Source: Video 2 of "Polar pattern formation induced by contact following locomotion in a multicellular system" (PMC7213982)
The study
The authors use "KI" cells, a mutant strain of the social amoeba Dictyostelium discoideum that lacks all chemotactic activity and does not form aggregates when starved. They film populations and single cells, track and analyse the motion, and compare it with simulations, to ask how contacts between cells relate to movement of the whole population.

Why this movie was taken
It is the high-magnification view of a KI cell population, following a low-magnification scan of a whole plate. Cells were spread on non-nutrient agar (2.0 to 3.0 × 10^5 cells/cm²) and starved for about 16 h at 21°C. A punched-out piece of agar was then placed upside down on glass, so that a monolayer of cells lies between agar and glass. Single grey panel, phase contrast, 20x objective; no colour marker. Fluorescent microbeads taken up by cells were used for tracking in this experiment; whether the bright specks are beads is not stated. One image every 15 s for 1.66 h; the file appears to show each image about twice. No printed clock. Scale bar 100 µm.

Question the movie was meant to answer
How are the cells distributed across the field, and how do the cells and their local density change over time?

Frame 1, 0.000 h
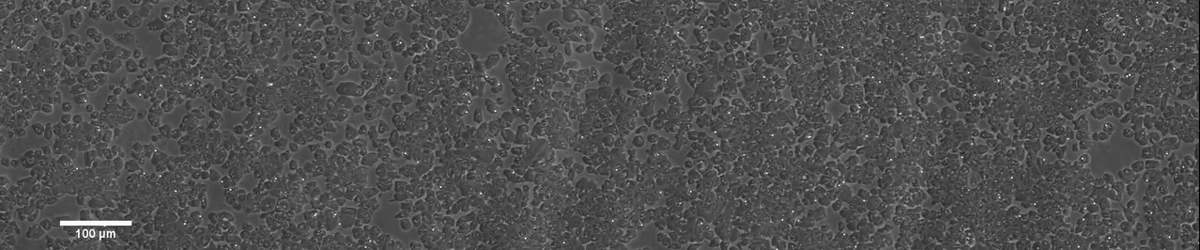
These are starved Dictyostelium amoebae, flattened between agar and glass and still living as a sheet of individual cells. Each cell normally crawls by polymerising actin into pseudopods at its front and contracting myosin II at its rear. In wild-type populations, starvation turns on cAMP relay: cells secrete pulses of cAMP, climb the gradient, join head to tail in streams and pile into mounds within about half a day. KI cells lack chemotaxis, and after 16 h this field indeed shows no mound or stream. That leaves contact, through adhesion molecules and mechanical pushing or pulling, as the likely way for neighbours to influence each other's direction, which the experiment can probe.

At the start the monolayer is nearly confluent but uneven. Cells are packed most tightly through the middle and much of the right, and more loosely at the left, where bare spaces separate small clusters. In the close-up, cells roughly 15 µm across surround an empty patch about 70 µm wide; some abut in short rows, others are rounded or elongated, with no obvious shared orientation. Bright specks within many cells could be ingested beads or refractile vesicles. One frame cannot reveal whether the density differences are moving or are simply patchy plating.

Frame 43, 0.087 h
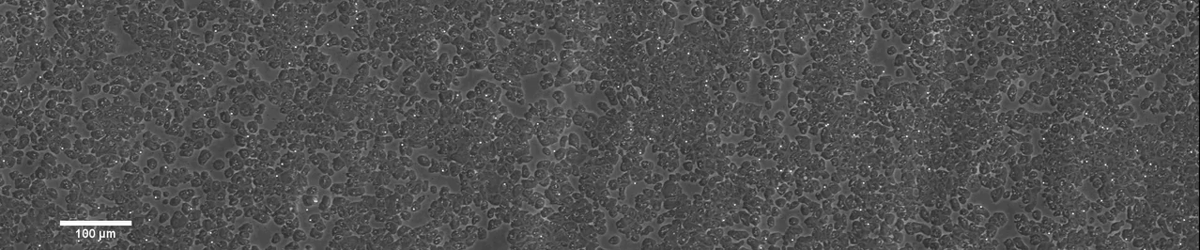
The sheet is a fluid, motile population: these amoebae crawl fast enough to rearrange local density within about five minutes. In the close-up, cells enter the 70 µm bare patch within the first minute and split it into smaller gaps. Those gaps shift and shrink, and by 0.087 h most of that area is tightly packed, with small spaces left elsewhere. One cell carrying a distinctive cluster of specks covers roughly 55 µm in about 3.5 minutes, near 16 µm/min, brisk for Dictyostelium and consistent with pseudopod-driven crawling rather than passive spreading. Five minutes without food rules out cell division as the source of the filling.

Across the field the largest bare spaces have also closed while others opened, so these gaps are not a fixed record of plating. Probably, cells advance freely into open space and are constrained where neighbours touch. The broad slanted bands, in contrast, stay fixed while cells turn over, so they probably come from the agar or illumination rather than from packing; similar soft stripes lie beneath sparse cells in a companion low-density movie. No mound or stream forms.

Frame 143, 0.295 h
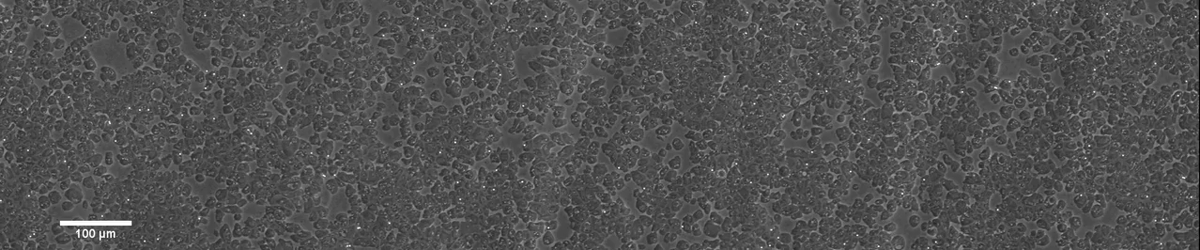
The population keeps redistributing without aggregating: these amoebae pass through the same ground in turn, so local density rises and falls over a few minutes. In the close-up, a gap about 70 µm long opens by 0.123 h, is broken up and largely filled by 0.191 h, and crowded cells cover much of the area by 0.227 h. New spaces then form below and later above, so filling is not a one-way spread toward even coverage.

Two rounded cells, one with a large pale inclusion, stay within about 6 µm throughout. Stage drift therefore cannot explain the turnover. They are probably inactive or firmly attached, and the others move past them.

The loose sheet has no common heading: refractile specks, most probably carried inside cells, travel in all directions with almost no net drift. Neighbours about 20–35 µm apart agree in direction only weakly, and beyond that not at all. Contact may briefly bias direction in small groups, but independent crawling with crowding could also produce short-lived gaps.

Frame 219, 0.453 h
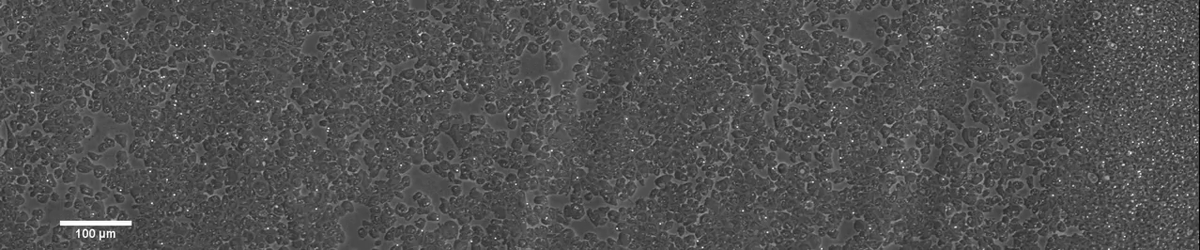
A coherent dense front is now sweeping into this field: amoebae packed almost edge to edge enter from the right from about 0.37 h and cover roughly 185 µm by 0.453 h. Behind the front, gaps close, cell outlines are hard to resolve and refractile specks crowd together, as expected if cells are tightly packed. Unlike the stationary slanted bands, this is a travelling density change.

It is also a change in order. Inside the dense zone the specks, most probably carried in cells, flow together in the band's direction at about 17–20 µm/min, whereas those ahead still move every way with no net drift. The edge advances faster, at roughly 30 µm/min. A rounded, ring-like cell overtaken by it moves leftward at about 16 µm/min, close to this shared flow, and ends deeper inside. So the front advances by incorporating cells ahead as well as by its members' own crawling.

Because KI cells lack chemotaxis, a cAMP wave is an unlikely driver; in earlier work similar travelling structures of KI cells formed without detectable dependence on extracellular cAMP (PMC3725511). Contact-guided following probably aligns neighbours, though crowd expansion remains possible until a rear edge appears.

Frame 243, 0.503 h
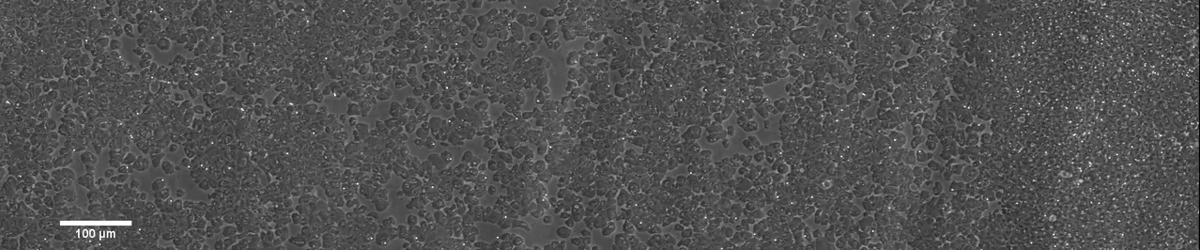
The dense front keeps advancing and recruits the amoebae it meets. In three minutes it gains roughly 85–100 µm, still near 30 µm/min, and stays a coherent edge across the field. The dense zone now reaches about 300 µm in from the right.

Just ahead of the edge, a gap about 90 µm long opens along the front by 0.470 h, then breaks up and closes as the front passes. Bare space persisting right up to contact argues against long-range pushing; cells are probably captured on touching the front.

The ring-like cell drifts leftward at only about 4 µm/min at first, but reaches roughly 20 µm/min in the last minute, when it lies well behind the edge. A second, overtaken nearer the edge, barely moves. Newly joined cells thus seem to pick up the group's motion gradually, probably through adhesion or traction from neighbours, though these rounded cells may be carried passively.

No rear edge has appeared, so a finite travelling band remains unproven.

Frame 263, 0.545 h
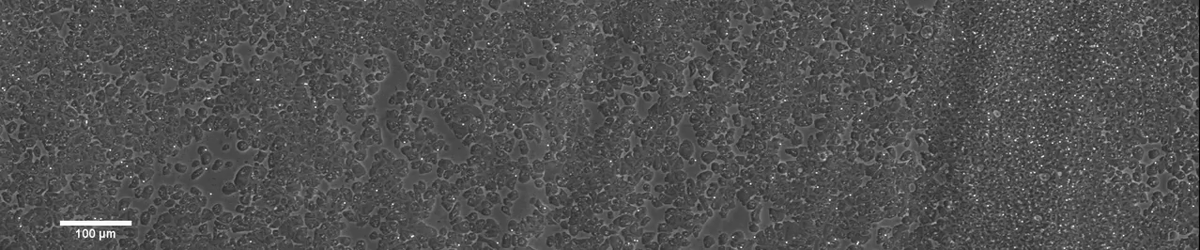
The dense zone now proves to be a finite band: a rear boundary has entered from the right, where amoebae separate and gaps reopen from about 0.518 h. By 0.545 h the compact zone spans roughly 270 µm. Its front has gained about 75 µm, still near 30 µm/min, and the rear follows in the same direction. This weakens the crowd-expansion explanation I left open and fits a travelling density wave.

Inside it, three rounded cells all drift the way the band is moving. One barely moves just after the front closes the gaps beside it, then reaches about 20 µm/min after 0.524 h, supporting delayed recruitment. That later speed is also typical of its neighbours: most tracked specks in the band head the same way at about 20 µm/min. The front is about half as fast again, so the band outruns its members. It must persist by taking in cells at the front and shedding them behind. Contact-guided following could keep members aligned until they lose neighbours at the rear, but individual exits are not resolved.

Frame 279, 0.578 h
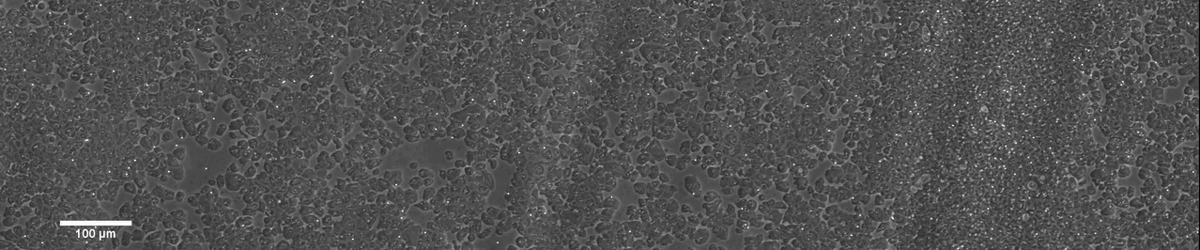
The dense band keeps its size as it travels: over these two minutes its front gains about 55–60 µm and its rear boundary follows by a similar distance, leaving it roughly 280 µm deep or slightly more. Gain of cells at the front and loss at the rear therefore look roughly balanced. In the close-up, the last gap beside the front closes from the band side by 0.572 h, still with bare space persisting until contact.

Two rounded cells inside the band move with it at only about 9–12 µm/min, and a third, newly engulfed, moves barely 2–3 µm. They are slow exceptions: specks throughout the band, most probably carried in ordinary members, keep a shared speed near 18 µm/min. Relative to a front moving at about 30 µm/min, a typical member would slip back slowly and stay in the band for roughly 20 minutes before trailing out, while slower cells fall out sooner.

Ahead, cells still cluster and leave spaces up to about 110 µm long.

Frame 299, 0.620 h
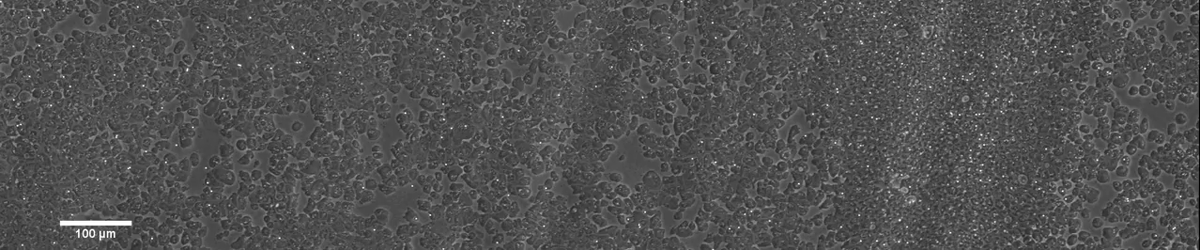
The travelling band keeps recruiting amoebae at its front and leaving them behind at its rear, but the two are less evenly matched than before. The front gains roughly 75–85 µm in 2.5 minutes, still near 30 µm/min, while the ragged rear follows by only about 40–50 µm. The compact zone is now a little over 300 µm deep, so my "roughly balanced" may have been temporary, though the rear is too irregular to be sure. Behind it, cells separate into clusters again, with spaces up to about 100 µm wide.

Rounded cells inside the band do not all share its motion. Two drift with it at about 11–12 µm/min, one near the newly joined edge at about 5 µm/min, and another, surrounded by packed cells, stays within about 3 µm. Most of the material around them flows forward together at about 18 µm/min, and only about one speck in twenty is nearly still. The band is thus a coherent stream with a few stragglers. The stationary cell is probably firmly attached or inactive, while neighbours slip past and crawl on their own actin-driven pseudopods, probably aligned by contact.

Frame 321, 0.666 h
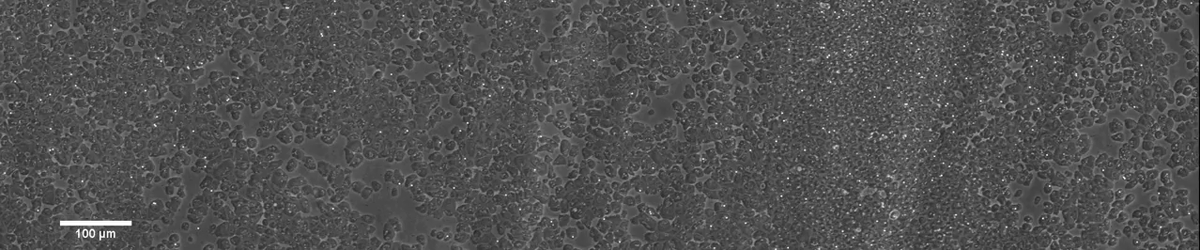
The travelling band carries on by capturing loose amoebae at its front and releasing them at its rear. The front gains roughly 65–80 µm in 2.8 minutes, slightly slower than before at 25–30 µm/min. The ragged rear follows by a similar distance, so the band stays a little over 300 µm deep and the widening I noted last time did not continue.

Capture is uneven at the cell scale. A gap about 60 µm long beside the front narrows by 0.634 h and largely closes by 0.643 h. Another opens right against the edge at 0.651 h and is gone by 0.666 h. Cells just ahead thus still move apart until the band meets them, supporting local contact over a long-range signal.

Inside, one rounded cell drifts with the band at only about 7 µm/min, while another shifts less than 12 µm overall. The wave still outruns these cells, which are probably poorer movers than their crawling neighbours.

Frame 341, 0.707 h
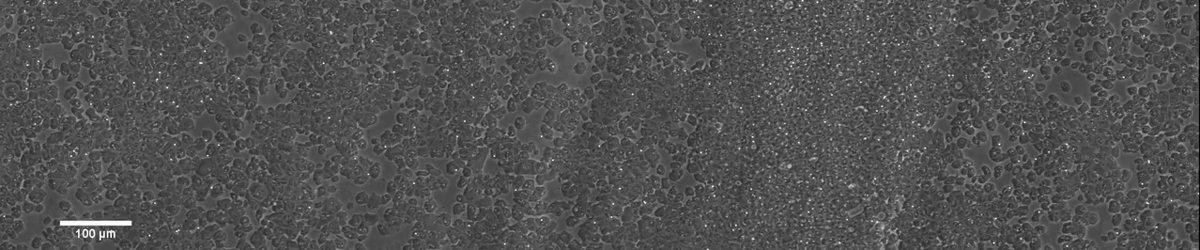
The travelling band still recruits amoebae at its front and sheds them behind. Its front gains roughly 75–80 µm in 2.5 minutes, about 30 µm/min. Cells separate again at the ragged rear, which follows by a broadly similar distance, leaving the band a little over 300 µm deep.

One ring-like cell, at the edge at 0.666 h, moves with the band at once, covering about 53 µm (roughly 21 µm/min), yet still falls behind the front. Two rounded cells deeper inside barely move until about 0.693 h, then both drift in the band's direction. Recruitment therefore need not be delayed; its timing varies, probably with each cell's attachment and contact with crawling neighbours.

Ahead, a large rounded cell stays within about 3 µm until about 0.701 h, while gaps beside it open and close as neighbours move. With the edge only tens of micrometres away, this again argues against bulk pushing. Local capture followed by contact-guided crawling remains the likelier explanation, though individual contacts are not resolved.

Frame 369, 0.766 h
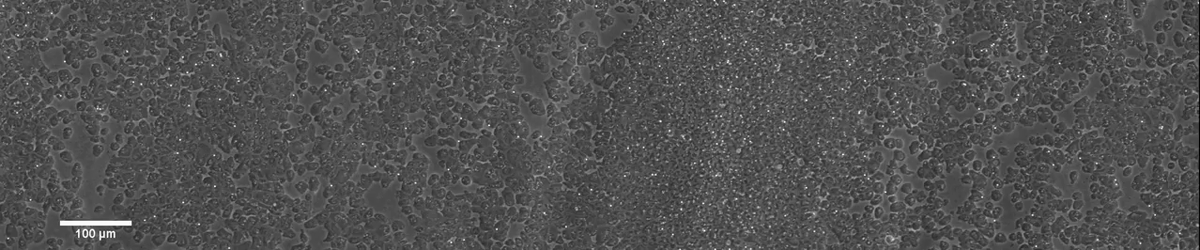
The band recruits amoebae a little faster than it releases them over this interval. Its irregular front gains roughly 110–135 µm in 3.5 minutes (just over 30 µm/min), while the ragged rear follows by about 60–90 µm. The compact zone deepens to roughly 340–390 µm, so its size fluctuates rather than holding steady.

Capture looks two-step. Gaps beside the front shrink to thin channels by 0.726 h and are gone by 0.747 h, and only afterwards do individual outlines give way to crowded refractile detail. Cells probably make contact first, then pack more tightly. A higher-magnification companion movie of a band shows its cells as a mosaic of smaller, still separate outlines, so tighter packing is more likely than overlap.

One rounded, ring-like cell inside the band stays put until 0.726 h, shifts about 18 µm with the band by 0.747 h, then nearly stops. Its neighbours do not stop and start like this: specks in the band keep flowing forward at about 18 µm/min. This cell's grip on the substrate probably lets go and catches again as others pass.

About 700 µm ahead, a space some 150 µm long opens, showing that uncaptured cells still redistribute independently of the band.

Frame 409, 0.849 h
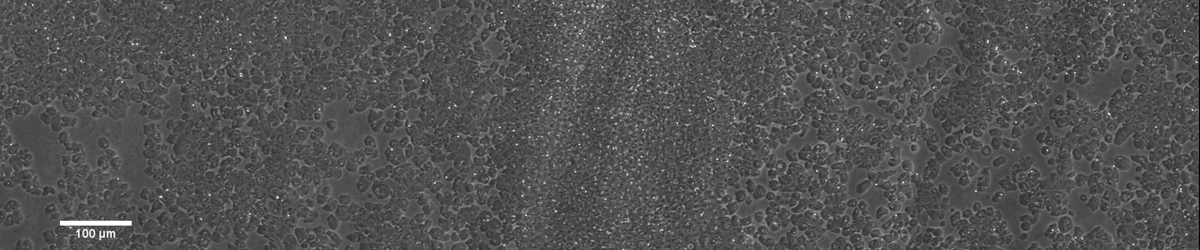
The travelling band keeps its form by exchanging cells: loose amoebae join at the front and separate again at the rear. Its front gains roughly 140–170 µm in five minutes, near 30 µm/min, while the ragged rear follows by a similar or slightly larger distance. The band stays about 350 µm deep, so the earlier deepening has stopped. In the close-up, cells keep visible outlines and narrow spaces until the edge reaches them, and the last open spaces are gone by 0.822 h.

Two rounded cells inside, roughly 100 µm apart, drift slowly until 0.793 h. Both then move with the band at about 25 µm/min until 0.822 h, before one slows again. The flow around them is steady, near 19 µm/min, so the band as a whole does not surge. These rounded cells are probably dragged along in turn as they gain and lose hold on neighbours or substrate.

About 500 µm ahead, bare ground expands to some 150 µm across while cells cluster around it, still without mounds or streams.

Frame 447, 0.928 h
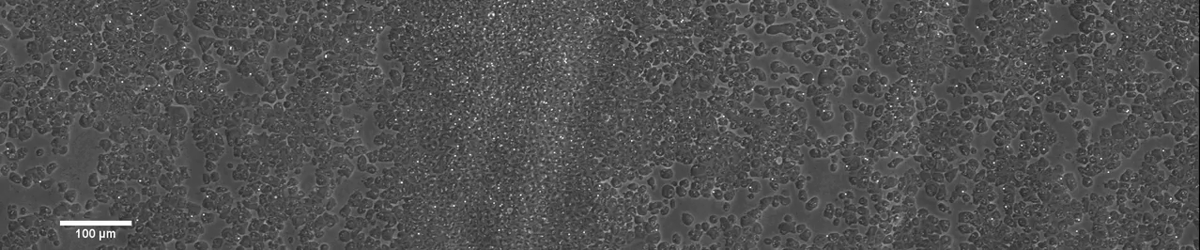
The travelling band crosses fresh ground while staying about 340–360 µm deep, so amoebae still join its front and separate at its rear at roughly matched rates. Over 4.7 minutes the front gains about 150 µm, a little over 30 µm/min, and the ragged rear follows by a similar or slightly larger distance. The band has now kept its form across more than half the field, without turning into a mound or stream.

In the close-up, a bare pocket at the edge is not simply filled where it lies. It seems to shift ahead of the band by about 70 µm between 0.849 and 0.888 h, near front speed, as cells close its trailing side and others apparently withdraw ahead. This weakens my argument that bare space at the edge excludes pushing: short-range pushing or coincidental local movement could contribute. Dense refractile packing follows, again after gap closure.

Behind the band, spaces exceeding 100 µm open from about 0.901 h, with cells clustered around them. Released cells probably lose sustained contact and shared direction there.

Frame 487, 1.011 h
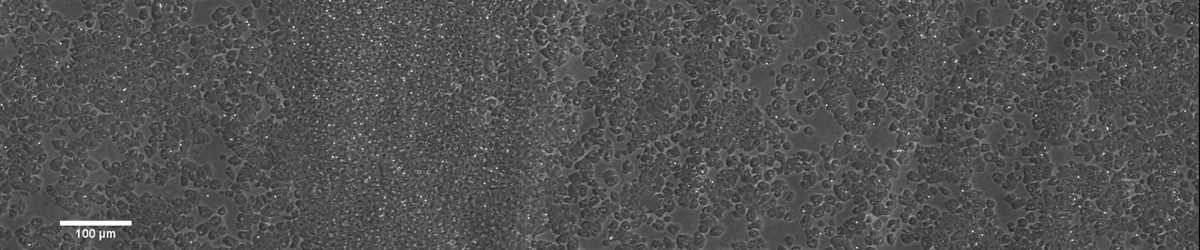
The travelling band still recruits loose amoebae at its front and sheds them at its rear, though recruitment again slightly leads. The front gains roughly 140–170 µm in five minutes, a little over 30 µm/min. The ragged rear follows by about 100–160 µm, leaving the compact zone some 370 µm deep, within its earlier range of fluctuation.

Two bare pockets at the edge shift ahead by about 50–55 µm between 0.928 and 0.955 h, near front speed, and cells close behind them. Cells just ahead thus begin to move before the uniformly packed zone reaches them. The lead is short: specks start to drift forward only within about 40 µm of that zone, two or three cell widths, and beyond that their headings stay random. Short-range pushing or following along brief chains of contacts could do this; a long-range push or signal is unlikely.

A ring-like cell newly inside the band drifts with it at about 12 µm/min, then slows to 2–3 µm/min as packing becomes uniform around it. Its neighbours keep flowing at about 19 µm/min and slip past, so tight packing alone does not carry a cell. Behind the band, cells again cluster around open spaces, without mounds or streams.

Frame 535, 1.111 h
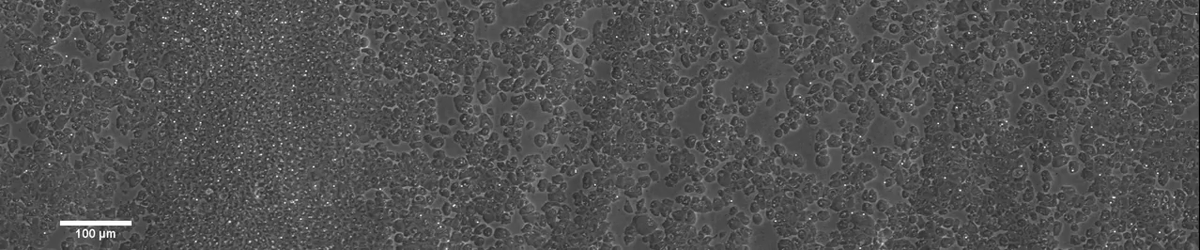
The travelling band sweeps on, with amoebae leaving its rear about as fast as they join its front. Over six minutes the front gains roughly 180–195 µm, still just over 30 µm/min, while the ragged rear follows by about 170–250 µm. The compact zone is about 320–400 µm deep, with no clear change beyond the irregularity of its rear.

At the edge, a space about 45 µm long is open at 1.028 h and closed by 1.044 h, and uniform refractile packing follows by 1.061 h. Inside, one cell carrying specks stays within about 5 µm until 1.061 h, drifts roughly 23 µm with the band by 1.094 h, then stops. A large rounded cell beside it reaches 20–25 µm/min, like most of its neighbours, which flow forward at about 21 µm/min.

Elsewhere a distinctive trio of specks, probably within one cell, appears to travel about 30 µm/min between 1.044 and 1.078 h, matching the front. A few members may thus keep pace for a time and stay in the band longer than most, which slip back slowly.

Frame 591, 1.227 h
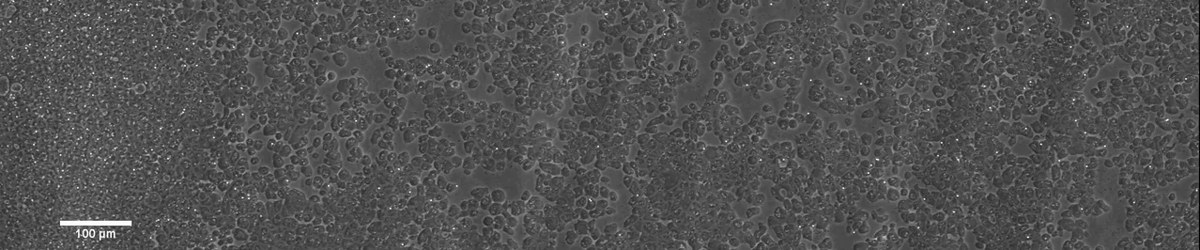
The travelling band is leaving the field, still recruiting amoebae while its front can be seen. Its front keeps a pace just over 30 µm/min and passes out of view around 1.21 h. The ragged rear follows by roughly 240–280 µm over seven minutes, so the band keeps its pace. It is about 310–350 µm deep at 1.15–1.17 h; once the front has gone, turnover at its two edges can no longer be compared.

From 1.130 to 1.169 h bare space stays against the advancing edge, with the ground behind it filling and then turning to uniform refractile packing. This fits cells moving only just before capture, within a few cell widths of the packed zone. A large ring-like cell shifts only about 10 µm while the front sweeps past, and changes between round and elongated. It is probably firmly attached and squeezed by neighbours, which stream past at about 20 µm/min, so packing alone does not carry it.

Behind the band, cells cluster around spaces up to 100 µm wide, and bare ground is clearly more extensive than before the band came. No mound or second band appears, so released cells revert to a loose state, but a sparser-looking one.

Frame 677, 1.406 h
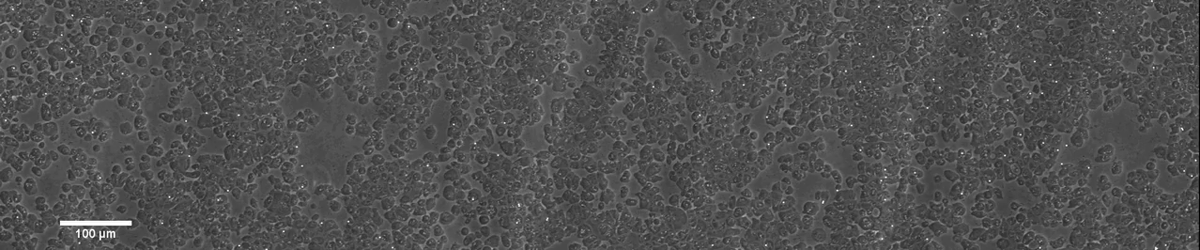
The travelling band finishes crossing the field by dissolving at its rear, as amoebae that were packed together come apart into a loose population. The rear recedes about 300 µm in some nine minutes, near 32 µm/min, and leaves view by about 1.38–1.4 h, so it keeps its pace to the end.

Release looks like capture in reverse. Uniform refractile packing gives way to individual outlines, then narrow spaces, and by 1.377 h bare ground more than 100 µm across. Inside the band, a ring-like cell moves about 15 µm with it by 1.256 h, while a nearby cluster of specks stays within about 10 µm throughout, even as the rear passes over it. The band thus leaves some material behind.

Released cells lose their shared heading over a short distance rather than at once. Just behind the rear they still drift with the band at about 5–7 µm/min, down from nearly 20 inside it, and some 100–150 µm farther back that drift is gone, although many still touch in clusters. This weakens my idea that lost contact alone ends collective motion; losing alignment or sufficient crowding probably matters too. No mound or second band appears.

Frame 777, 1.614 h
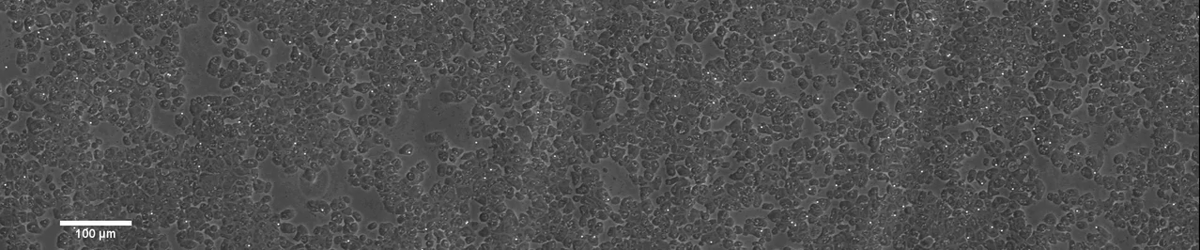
After the band has left, these amoebae stay motile but uncoordinated, reshuffling local density without building another front. In the close-up, a space some 75 µm long opens by 1.475 h, shifts and is largely filled by 1.579 h, while smaller gaps open elsewhere. By 1.614 h cells there are crowded enough to blur many outlines, yet no advancing edge forms. Local crowding alone therefore seems insufficient to start a band, and shared alignment over a larger group is probably also needed.

One large cell carrying a bright speck appears to drift about 65 µm in 12.5 minutes, near 5 µm/min and mostly across the band's former direction, so it keeps no trace of that heading. Further into the field, an old bare patch breaks up while one over 100 µm wide opens about 150 µm away and persists from 1.510 h, shrinking slightly. Cells thus do not simply spread into all free ground; adhesion to neighbours probably holds some back. Still no mound or stream forms, as expected without chemotaxis.

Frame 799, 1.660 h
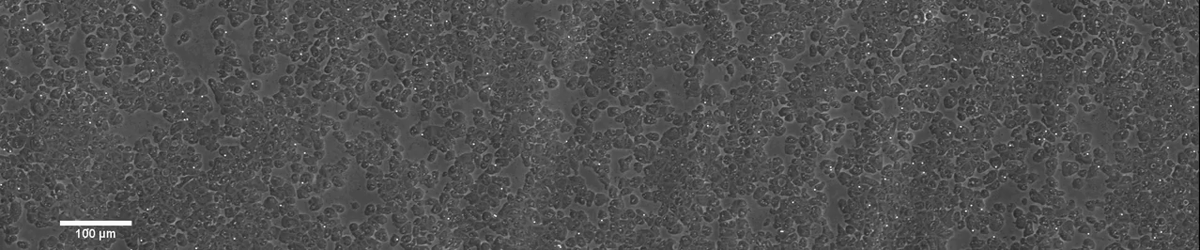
The population ends loose and motile: each amoeba moves on its own course, with no shared heading and no second band. In the close-up, one speck, probably carried in a cell, travels about 75 µm in 2.8 minutes, near 26 µm/min, perpendicular to the band's former path. That is faster than most: specks that are moving now cover ground at about 15 µm/min over half a minute, against about 21 inside the band. Cells have therefore lost alignment far more than the ability to crawl. Two other specks reverse course, and three stay within about 7 µm, probably in inactive cells or stuck to the substrate.

A bare space there shifts roughly 50 µm in the band's former direction as cells fill in behind it, yet no front forms. Drifting gaps therefore arise without a band, so a moving gap alone does not show collective motion. Further into the field, the patch I called persistent breaks up as others open, so adhesion holds cells back only briefly, if at all. Bare ground over the whole field nevertheless remains roughly three times as extensive as before the band, a lasting change in local density. Without chemotaxis, no mound or stream forms.

